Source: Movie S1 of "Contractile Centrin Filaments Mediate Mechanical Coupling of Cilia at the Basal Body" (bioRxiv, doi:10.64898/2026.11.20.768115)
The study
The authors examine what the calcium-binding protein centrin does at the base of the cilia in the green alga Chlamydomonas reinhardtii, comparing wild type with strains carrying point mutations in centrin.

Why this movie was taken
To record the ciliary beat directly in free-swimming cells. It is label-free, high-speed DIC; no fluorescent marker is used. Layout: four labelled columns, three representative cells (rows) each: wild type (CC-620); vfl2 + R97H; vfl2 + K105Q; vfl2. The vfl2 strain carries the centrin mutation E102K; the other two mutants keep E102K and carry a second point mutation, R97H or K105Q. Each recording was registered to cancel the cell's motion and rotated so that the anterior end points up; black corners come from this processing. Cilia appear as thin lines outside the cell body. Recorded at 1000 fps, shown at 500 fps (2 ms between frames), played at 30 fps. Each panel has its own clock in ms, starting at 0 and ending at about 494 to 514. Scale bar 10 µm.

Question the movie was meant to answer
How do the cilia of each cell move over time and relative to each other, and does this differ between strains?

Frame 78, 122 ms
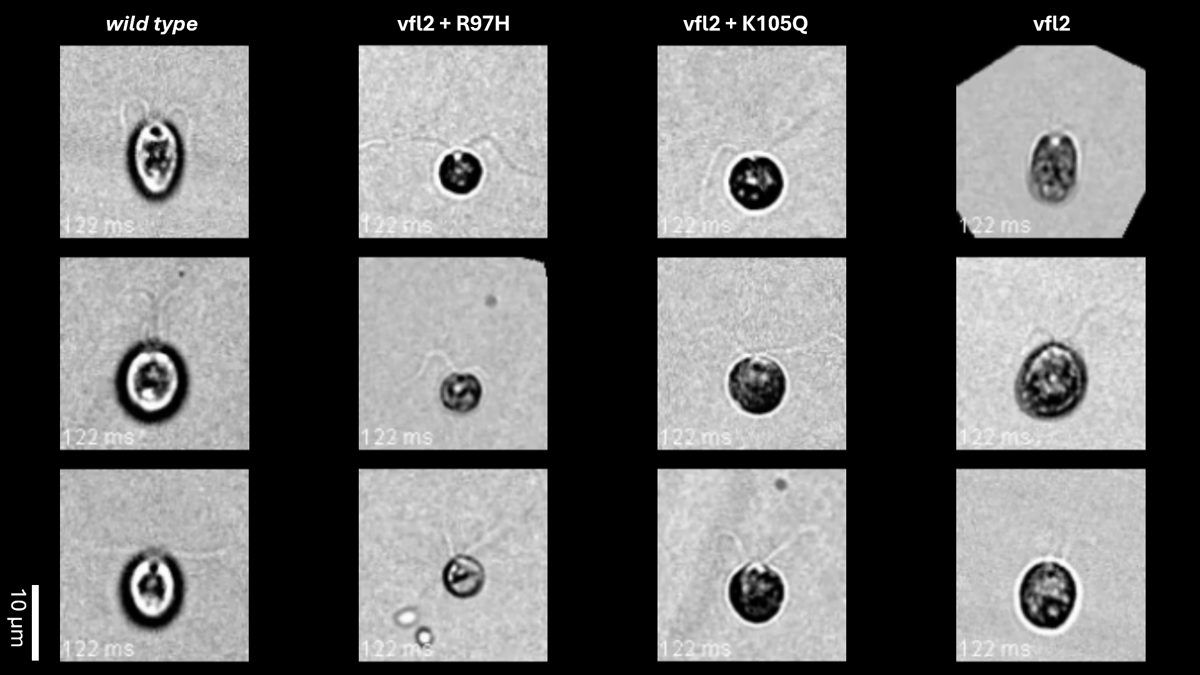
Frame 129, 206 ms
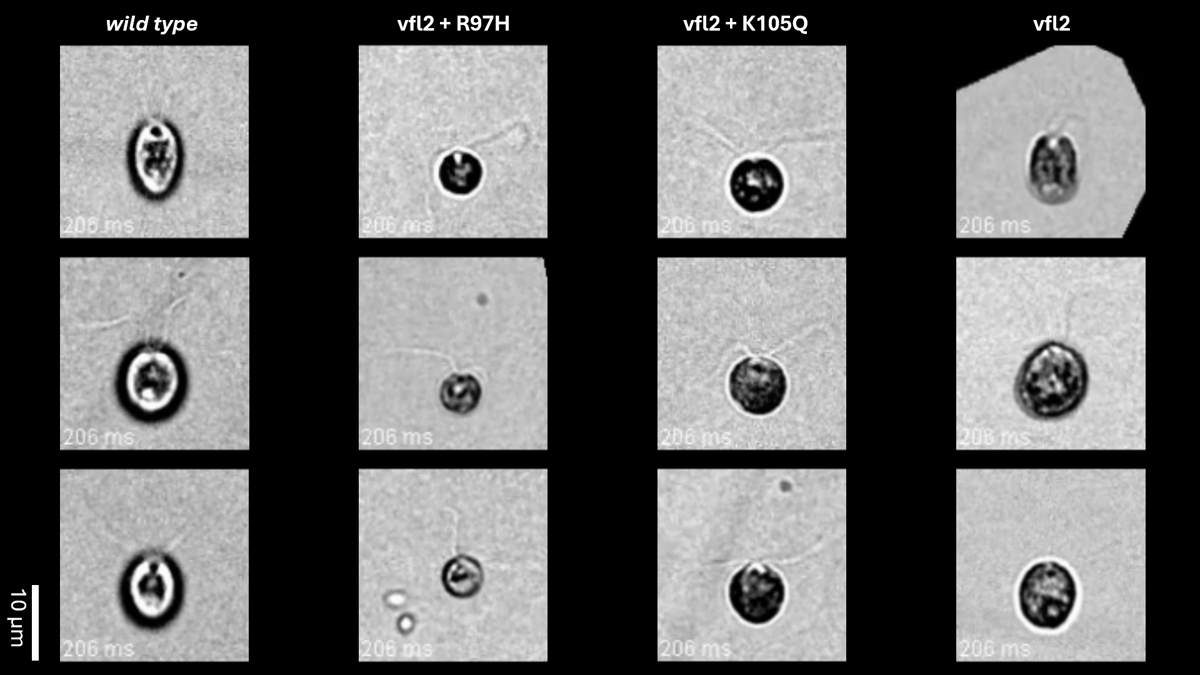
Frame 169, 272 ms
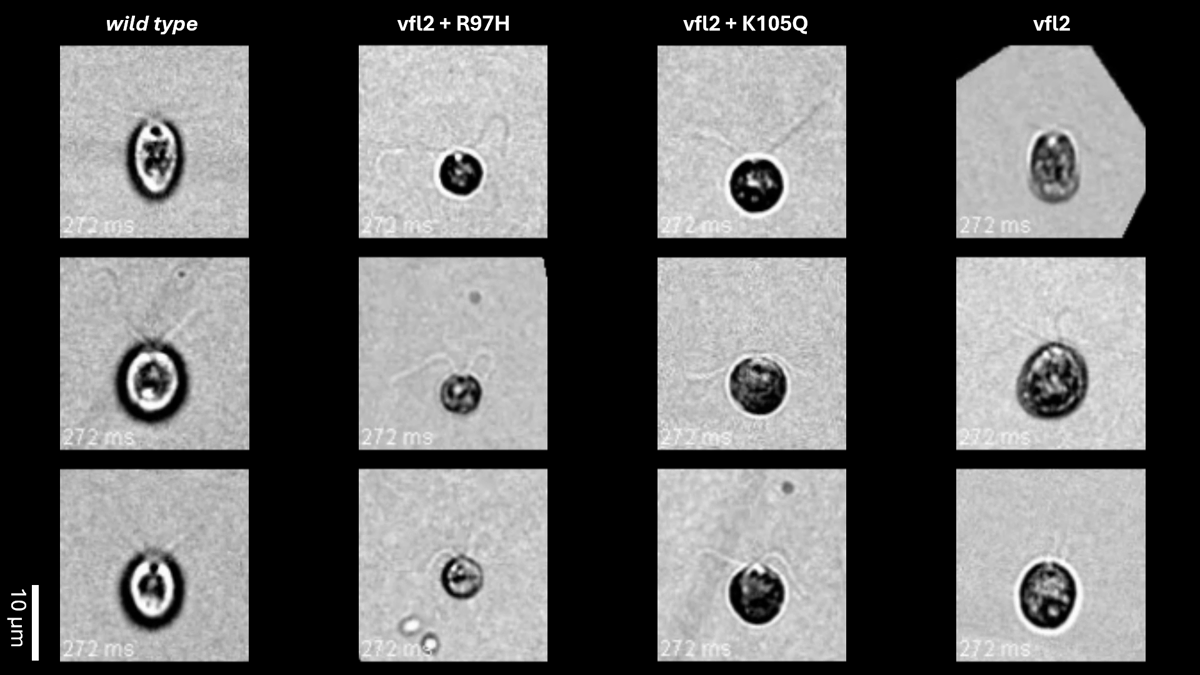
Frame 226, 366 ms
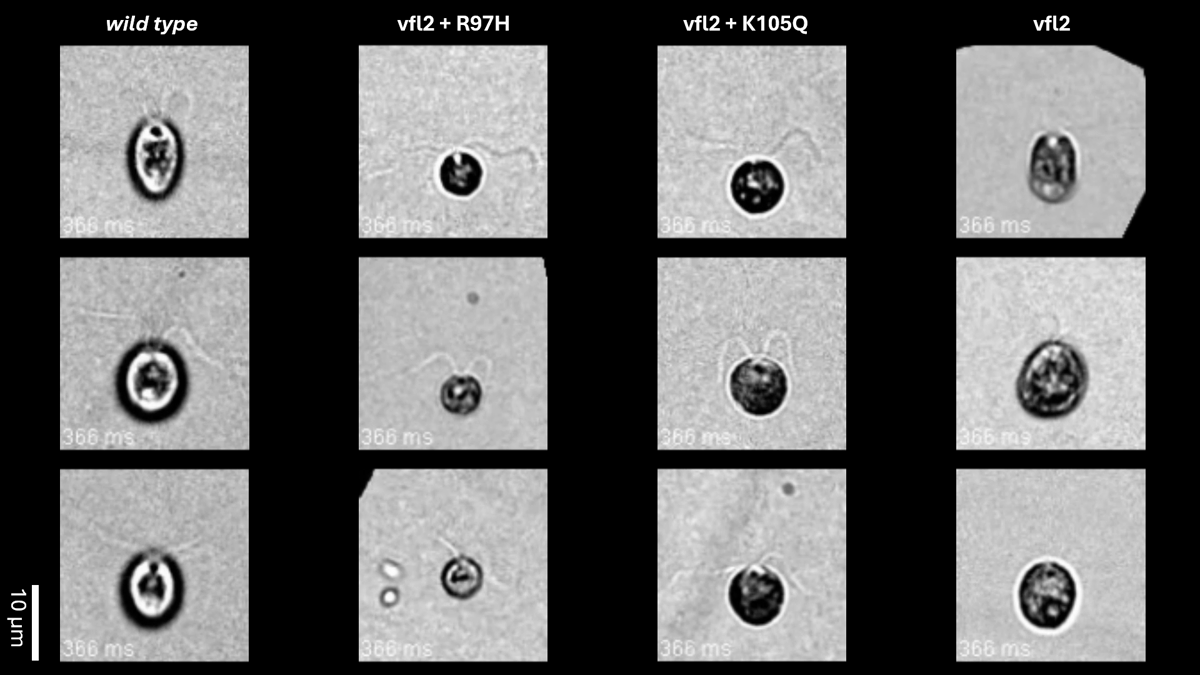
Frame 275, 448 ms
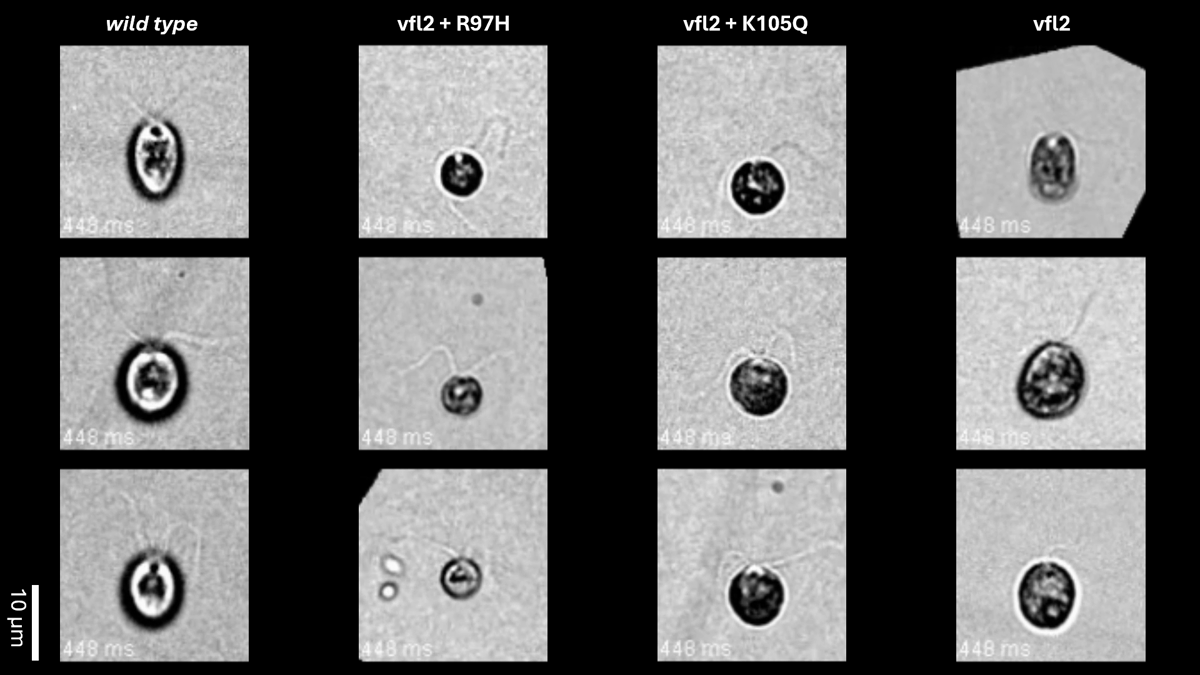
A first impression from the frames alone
A vfl2 cell keeps its two cilia at one common rate with a persistent phase offset, instead of letting them drift freely. In the frames, both cilia cycle in about 16 ms from roughly 100 ms onward. One repeatedly stands or sweeps out several ms after the other, for more than 20 beats, and full bends persist. A cell with defective distal-fiber centrin would be expected either to lose coupling and drift or to fall back in phase. A held offset of a quarter to a half cycle suggests residual coupling (hydrodynamic, body rocking or a remnant fiber) that favours a non-zero phase. Antiphase beating in ptx1 is a known relative, but this offset is neither in-phase nor strict antiphase. The cause is inference from one cell.

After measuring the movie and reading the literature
Two vfl2 cilia at one rate, out of step
In 1 of the 3 vfl2 cells shown, both cilia beat at about 59 beats per second for the last 0.4 s, the right one trailing the left by roughly a third to a half of a cycle, although the paper says only one cilium beats regularly in each such cell; whether the two are coupled cannot be told from so short a record.

The main limit first. Over the whole claimed span the two cilia are not shown to be locked: the lag is no steadier than shuffled beat intervals allow (p = 0.17, 24 event pairs). Only after 200 ms, a window chosen after seeing the data, is it steadier (p = 0.002, 18 pairs).

What is seen is still of use. Centrin is not detected at the distal fibre of vfl2 cells, and the paper reports that in each of four vfl2 cells only one cilium beats periodically. In 1 of the 3 vfl2 cells of Movie S1, the middle one, I see two cilia making full power and recovery strokes, often both in the same image, after removing the file's repeated frames. Hand-read events after 95 ms give 58.7 Hz on the left and 59.1 Hz on the right. The right stroke falls at 0.48 of the left cycle over 23 events (range 0.38-0.63) and 0.44 over the last 17. A template tracker gives 59.0 and 58.7 Hz and an offset of 0.29 or 0.37, depending on the anchor. The offset is a third to a half of a cycle; antiphase is possible but not established. The same tracker finds drifts of 4.5 and 5.9 cycles in two K105Q cells.

Several measurements are weak or contrary. The tracker follows its starting frequency. A finer grid gives 58 Hz for both cilia over the full record, but 62 and 59 Hz in the second half. One anchor failed in one wild-type cell. A simple ray signal gave a locking index of only 0.48. The offset itself creeps from about 0.6 to about 0.4, the right cilium loses a cycle before 100 ms, and it holds a stroke at 160-176 ms. The other two vfl2 cells gave no common rate.

The cause is untested. I put weak or intermittent coupling at 0.45, chance similarity of rates at 0.40 and artefact at 0.15. Fluid forces, body rocking and a remnant basal link cannot be told apart.

Off-phase locking is known: 2 R97H cells in the paper and antiphase in ptx1. What remains new is one displayed vfl2 cell with two periodic cilia, which vfl2's absence from the phase plots leaves unreported. The 2-s, 1000-fps recordings, traced blind in all two-ciliated vfl2 cells, would settle it.

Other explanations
1) Two uncoupled cilia with similar natural rates, about 0.40. For: p = 0.17 over the full span; each cilium is itself a steady clock; offset creeps. Against: late-window p = 0.002; a difference under 1 Hz would arise by chance in 11-16% of cells if natural differences had SD 5-7 Hz, a spread I assumed.
2) Artefact of tracking, repeats, reading or projection, about 0.15. Against: both cilia seen together, repeats removed, wild type near zero with mirrored templates. For: unblinded reading, anchors disagree (0.29-0.48), beat planes unknown.
A compatible description under either view: the paper's irregular cilium in a regular spell (long beat, held stroke, then about 18 regular beats). Fluid, body rocking and a remnant link cannot be separated; this cell's fibre was not imaged.

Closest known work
Nearest: the source preprint itself (opened): 2 R97H cells locked away from in-phase. Same kind of state; that strain retains an altered centrin fibre.
PMC7616080 (passages read): ptx1 antiphase, 82 Hz against 58 Hz in-phase, tens of seconds. Same: sustained non-in-phase beating. Differs: precise antiphase, switching, different mutation.
PMC3973360 (passages read): wild-type small phase lag and slips.
PMC8323821 (passages read): isolated apparatus with 10-41% mismatch drifts.
PMC7017343 (passages read): basal coupling; it cites Wan and Goldstein 2016 and Klindt 2017, which I did not open.
PMC13628304 (passages read): vfl2 revertants; no beat phases in those passages.
PMC11098555: only reference-list text returned.
Left as new: one vfl2 cell with two periodic cilia at a matching rate.

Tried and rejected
Ray-intensity phases: noisy, wild type jitters about 0.2 cycle. Polar kymograph: beats not separable. Prior sweep: low winding from the tracker alone is not evidence of locking. Autocorrelation: unstable. Shuffled-interval test: full span not significant. Fine frequency grid: agrees over the full record but gives 62 against 59 Hz in the second half, and works poorly on the K105Q control. Strict antiphase: not claimed. The first reader's constant offset: not supported.

